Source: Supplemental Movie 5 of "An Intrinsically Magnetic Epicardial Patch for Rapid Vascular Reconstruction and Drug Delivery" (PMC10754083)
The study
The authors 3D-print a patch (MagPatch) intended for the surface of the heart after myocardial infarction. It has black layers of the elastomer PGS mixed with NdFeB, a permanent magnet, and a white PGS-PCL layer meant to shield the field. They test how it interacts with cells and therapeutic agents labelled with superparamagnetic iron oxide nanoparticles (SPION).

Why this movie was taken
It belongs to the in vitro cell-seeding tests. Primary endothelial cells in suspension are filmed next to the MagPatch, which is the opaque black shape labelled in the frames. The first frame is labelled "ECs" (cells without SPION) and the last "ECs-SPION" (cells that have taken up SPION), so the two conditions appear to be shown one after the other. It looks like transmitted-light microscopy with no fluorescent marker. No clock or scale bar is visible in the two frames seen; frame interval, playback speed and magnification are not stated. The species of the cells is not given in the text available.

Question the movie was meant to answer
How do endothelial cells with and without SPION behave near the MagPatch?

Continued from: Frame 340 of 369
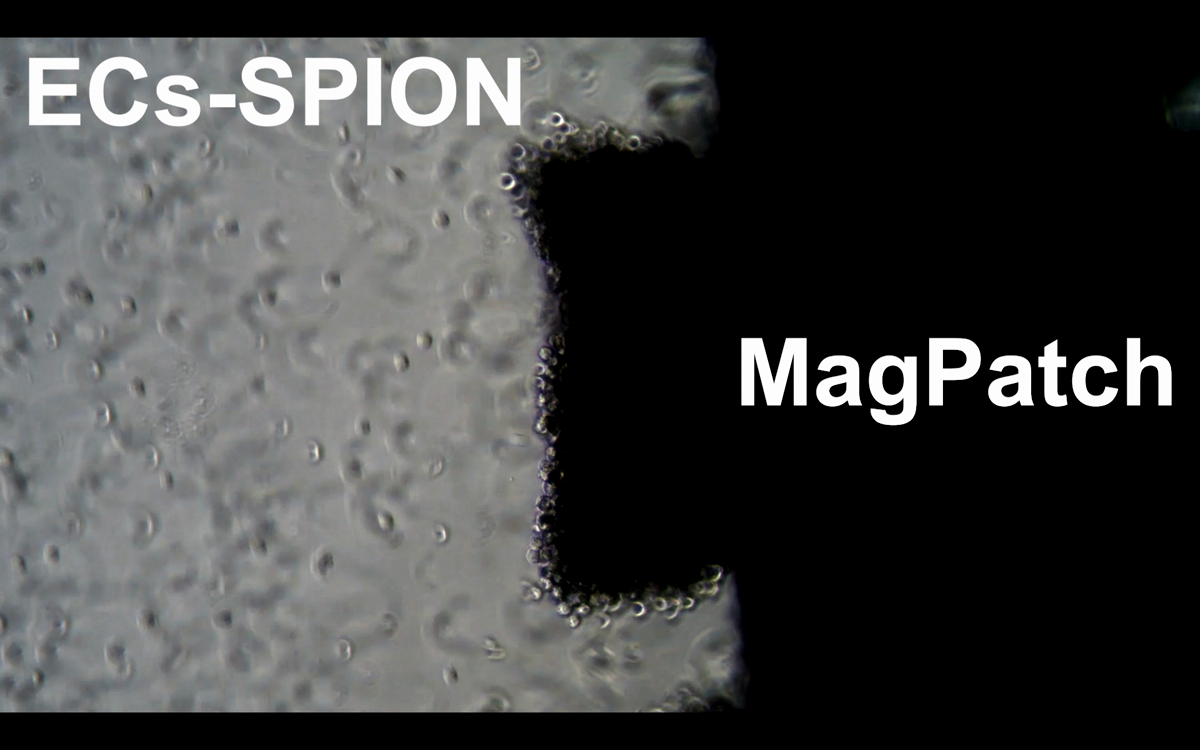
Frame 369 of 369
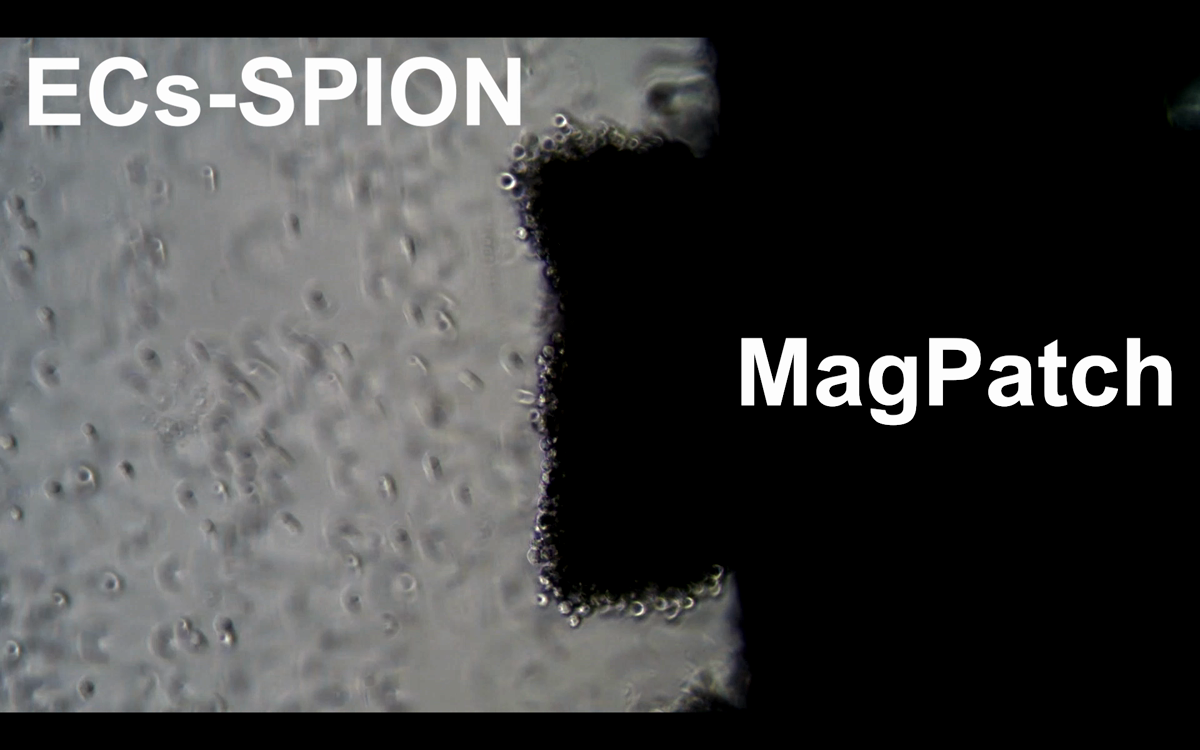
SPION-carrying endothelial cells are still being captured as the movie ends. Round cells dock just below the upper corner, on the lower face and on the upper flank; at mid-face, a fast streak runs onto the row and leaves a new round cell that stays through the last frames. Some therefore outrun the drift over their final few diameters, while others come in slowly. That mix suggests a magnetic pull that dominates near the edge and varies with SPION load or height, with flow probably bringing most cells within reach.

Free cells converge on the face throughout: nearly all that can be followed move toward it, slowly during a lull and faster in the late surge, when they smear again. Fewer remain in focus by the end, which capture, flow or focus could explain. Earlier bound cells at the upper corner and both flanks barely shift, and the layer gains only slightly overall.

Cells with SPION thus form, keep and extend a layer that unlabelled cells did not form, supporting "enriched". The comparison is uneven, however, because the drift carried far more labelled cells to the edge while they were filmed. The round shape gives no evidence of spreading or viability.

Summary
Endothelial cells in suspension are rounded and move passively, so flow, drag and any magnetic force decide where they go. Without SPION (frames 48 to 158), many cells drifted toward the MagPatch while others, probably settled on the dish, hardly moved. The drift slowed near the wall, its direction changed, and no layer formed. After the title card (frame 159), a separate sequence showed endothelial cells carrying SPION. Endothelial cells take up iron oxide nanoparticles into cytoplasmic vacuoles [PMC3382777], which would give each cell a moment that the patch's field gradient can pull on.

These cells already lined the face and both flanks at frame 217, stacked at the upper corner. Free cells then drifted toward the face almost continuously while swaying along it. Single cells docked on the face throughout, with further dockings on the flanks, and stayed. Some crossed their last three or so cell diameters faster than their neighbours; others slowed or lingered. The layer grew fuller up to about frame 299, then gained only slightly. Flow probably delivered most cells, while a short-range magnetic force captured and kept those that came close. Bound cells stayed round throughout.

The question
The movie answers it largely, with an uneven control. Without SPION, endothelial cells drift toward the patch, slow, and leave only scattered cells at its edge. With SPION, they converge on the patch, dock one by one and form a layer that survives moving fluid. Capture and retention are therefore both seen, although formation of the first row was not. The final rapid approach of some cells fits magnetic attraction over a few cell diameters. The longer-range drift does not prove attraction, because unlabelled cells also drifted toward the patch and average speed fell near the wall in both sequences. During filming, the drift brought far more SPION-carrying cells to the edge. Playback speeds may differ, the patch outline, crowding and seeding time were not matched, and no non-magnetic patch is shown with SPION-carrying cells, so magnetism is the likely rather than the proven cause.

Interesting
1. Some SPION-carrying cells jump onto the row while others approach slowly or linger, blurred, at its edge. Uneven SPION uptake could explain this, but so could height relative to the patch edge. Confidence is moderate that the behaviours differ, low on why. Tracking cells in depth and then measuring single-cell iron would test it.

2. Bound cells stack at the upper corner and flanks, while a stretch of the upper face below that corner stays thinner. The local gradient could be patterning the layer through corner geometry or uneven NdFeB; flow shadows could do the same. The pattern is fairly clear, its cause uncertain. Mapping the field and repeating with a demagnetised patch would separate these.

3. Some cells sit outside the first row, still round. Magnetised neighbours may attract one another, or cells may simply stick together. Confidence is low. Blocking cadherins or removing calcium, with and without the field, would test this. In the paper's micropipette movie, a cell pulled off the patch draws out into a point toward it, so magnetic force and contact adhesion may both act. Its live/dead movie shows mostly live-stained cells on a seeded patch, but cannot tell whether the cells held here survive and spread; longer imaging with focal-adhesion markers would.

